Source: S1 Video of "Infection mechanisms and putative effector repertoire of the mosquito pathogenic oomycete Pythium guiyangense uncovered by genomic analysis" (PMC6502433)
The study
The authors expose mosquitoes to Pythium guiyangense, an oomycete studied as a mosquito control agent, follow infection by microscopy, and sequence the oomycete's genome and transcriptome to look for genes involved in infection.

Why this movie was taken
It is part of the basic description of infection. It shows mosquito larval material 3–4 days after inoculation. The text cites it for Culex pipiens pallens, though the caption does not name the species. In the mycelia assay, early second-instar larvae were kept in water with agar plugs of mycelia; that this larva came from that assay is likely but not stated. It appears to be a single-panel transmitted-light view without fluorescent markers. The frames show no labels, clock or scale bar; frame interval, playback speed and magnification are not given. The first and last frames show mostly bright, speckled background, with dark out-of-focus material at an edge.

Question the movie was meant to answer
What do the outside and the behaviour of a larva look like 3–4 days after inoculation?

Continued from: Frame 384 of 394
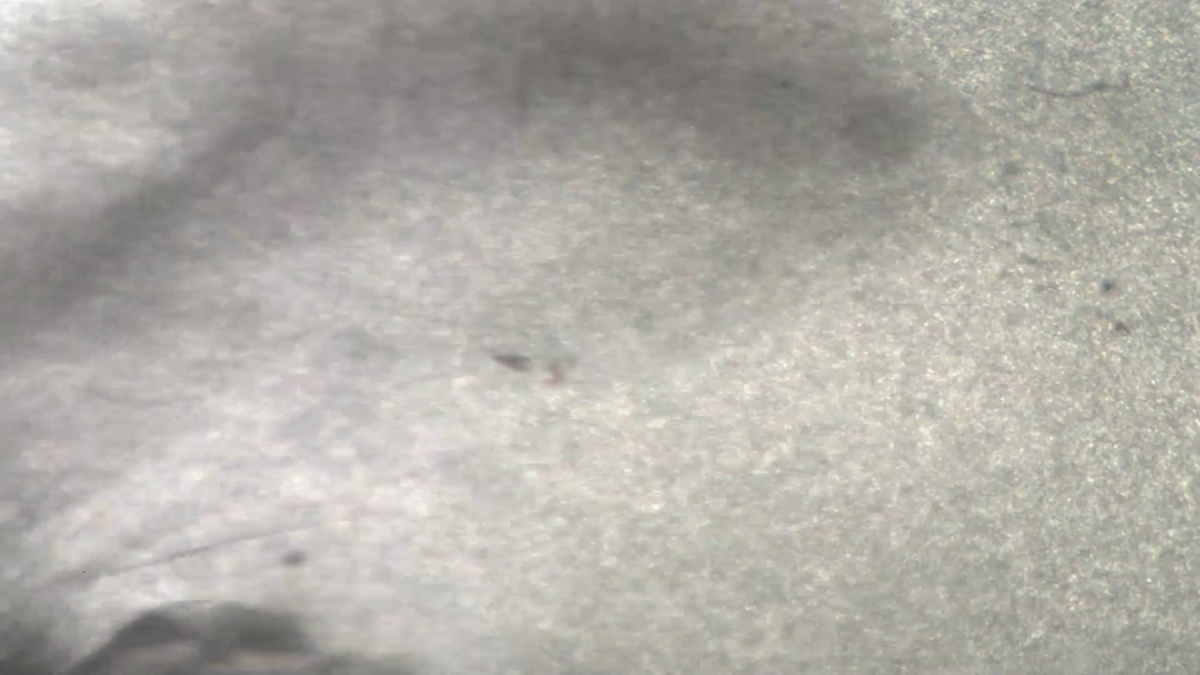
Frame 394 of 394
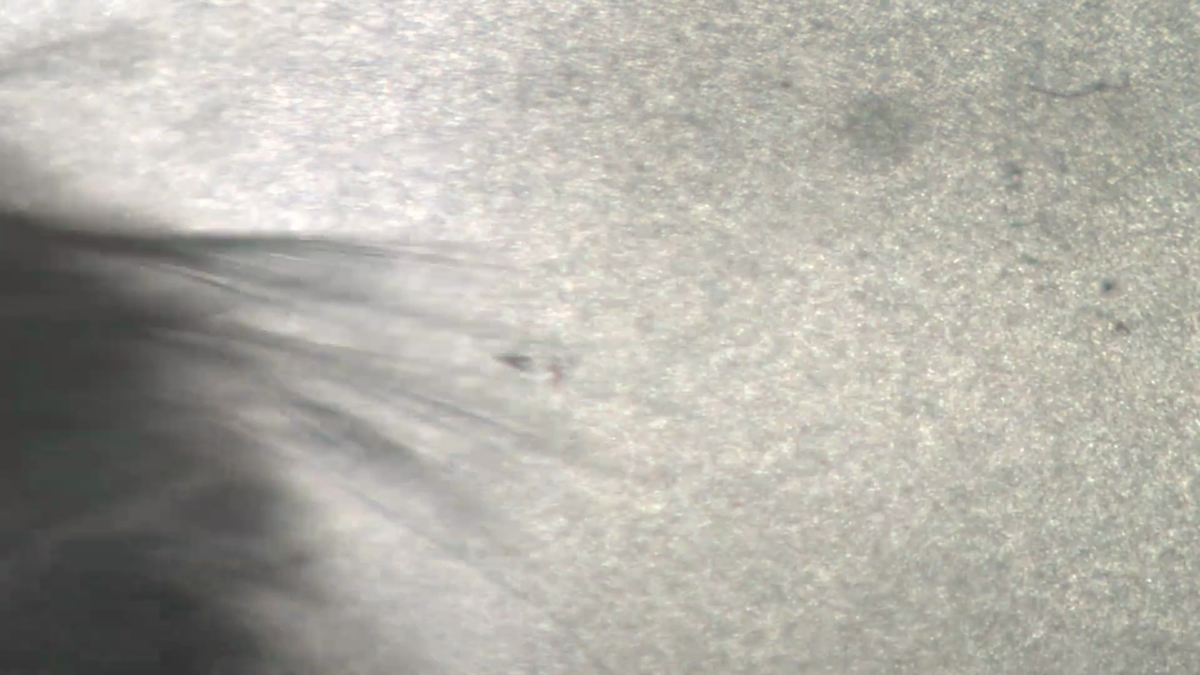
A larva is probably thrashing here, which strengthens the case for muscle activity raised in the last note. Its setal fan points obliquely away from the body in frame 386, is bowed by frame 387, is gone by 389, and by 392 lies along a different direction in dark, curved bundles. Sliding the mount alone would not turn and bow bristles like this. Alternating contraction of the flanks, with water drag bending the setae, would. Refocusing on different tufts, or on more than one larva, remains possible, because the body outline cannot be followed between frames.

The strands taper and converge toward the body in tufts, so they are setae, unlike the kinked filaments on the siphon. In the last frame the dark body is too blurred to show melanin or hyphae.

The movie therefore ends with a long view of a still but living larva, with a rhythmic internal pulse and probable hyphae at its siphon tip, followed by vigorous movement. The movement begins where that larva lay, so it is probably the same animal, still able to swim. How far it is infected cannot be told.

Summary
A mosquito larva feeds with mouth brushes, swims by bending its body and breathes through a siphon opening to the tracheae. From other work, insect-infecting oomycetes breach cuticle or gut lining with hyphae and feed inside. No frame interval is given, so times are frame numbers.

The larva's head, thorax and abdomen pass through the view in frames 4–122. It keeps one posture throughout, so the displacements are the slide moving. From about 130 to 376 the abdomen and siphon stay in view and outwardly almost still, but tissue beside the gut pulses every 13–15 frames, slowing to 19 between about 250 and 288. This is probably the heart, so the larva is alive. The abdomen curls slightly after about 240, and the tail jerks once at 286–290, together with the surrounding water. Kinked, branching filaments, probably hyphae, stay anchored at the siphon tip without measurable growth. At 377–378 the body abruptly leaves its resting pose and a bent body appears in its place. Changing body shapes and turning, bowed setae in frames 380–394 suggest vigorous thrashing, probably by the same larva.

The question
Largely answered. Outside, the larva keeps its setae and an apparently intact cuticle, with no hyphal mat or distinct melanised spot on the parts seen sharply. The exception is the siphon tip, where branched filaments, probably *P. guiyangense* hyphae, radiate outward (clear from about 130 to 376). In behaviour, the larva lies still for most of the movie with an internal pulse and no visible feeding, then probably bursts into movement at 377. It is therefore not dead, and probably not paralysed, at this stage. The movie cannot confirm the filaments' identity, show whether the long stillness is abnormal, or follow the larva without doubt through the blur, because it has no uninfected control, stain or continuous sharp view of the thrashing.

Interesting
1. The filaments cluster at the siphon tip while the abdominal cuticle looks bare. The tracheal opening could be an entry or exit route for hyphae; another *Pythium* also grew most on the siphon and head (PMC10971675). Confidence in hyphae is moderate, in either route low. Test: image labelled oomycete in the siphon and tracheae at successive times, with species-specific PCR of the tuft and uninfected controls.

2. The internal pulse slows from about 14 to 19 frames just as the abdomen curls, then recovers around the tail jerk. The rhythm is well supported, its origin in the heart is probable, and a link to infection is a guess. In mosquito larvae the heart pumps only toward the head (PMC5027632). Test: record heart rate with a known frame interval, before and after touch, in infected and uninfected larvae.

3. Tissue nearer the thorax is mottled, whereas posterior segments keep lengthwise streaks, probably muscle (about frames 90–103). Breakdown may advance along the body, though anatomy or focus could explain it and the larva can probably still thrash. Confidence is low. Test: compare phalloidin-stained muscle and hyphal density segment by segment in infected and starved larvae.

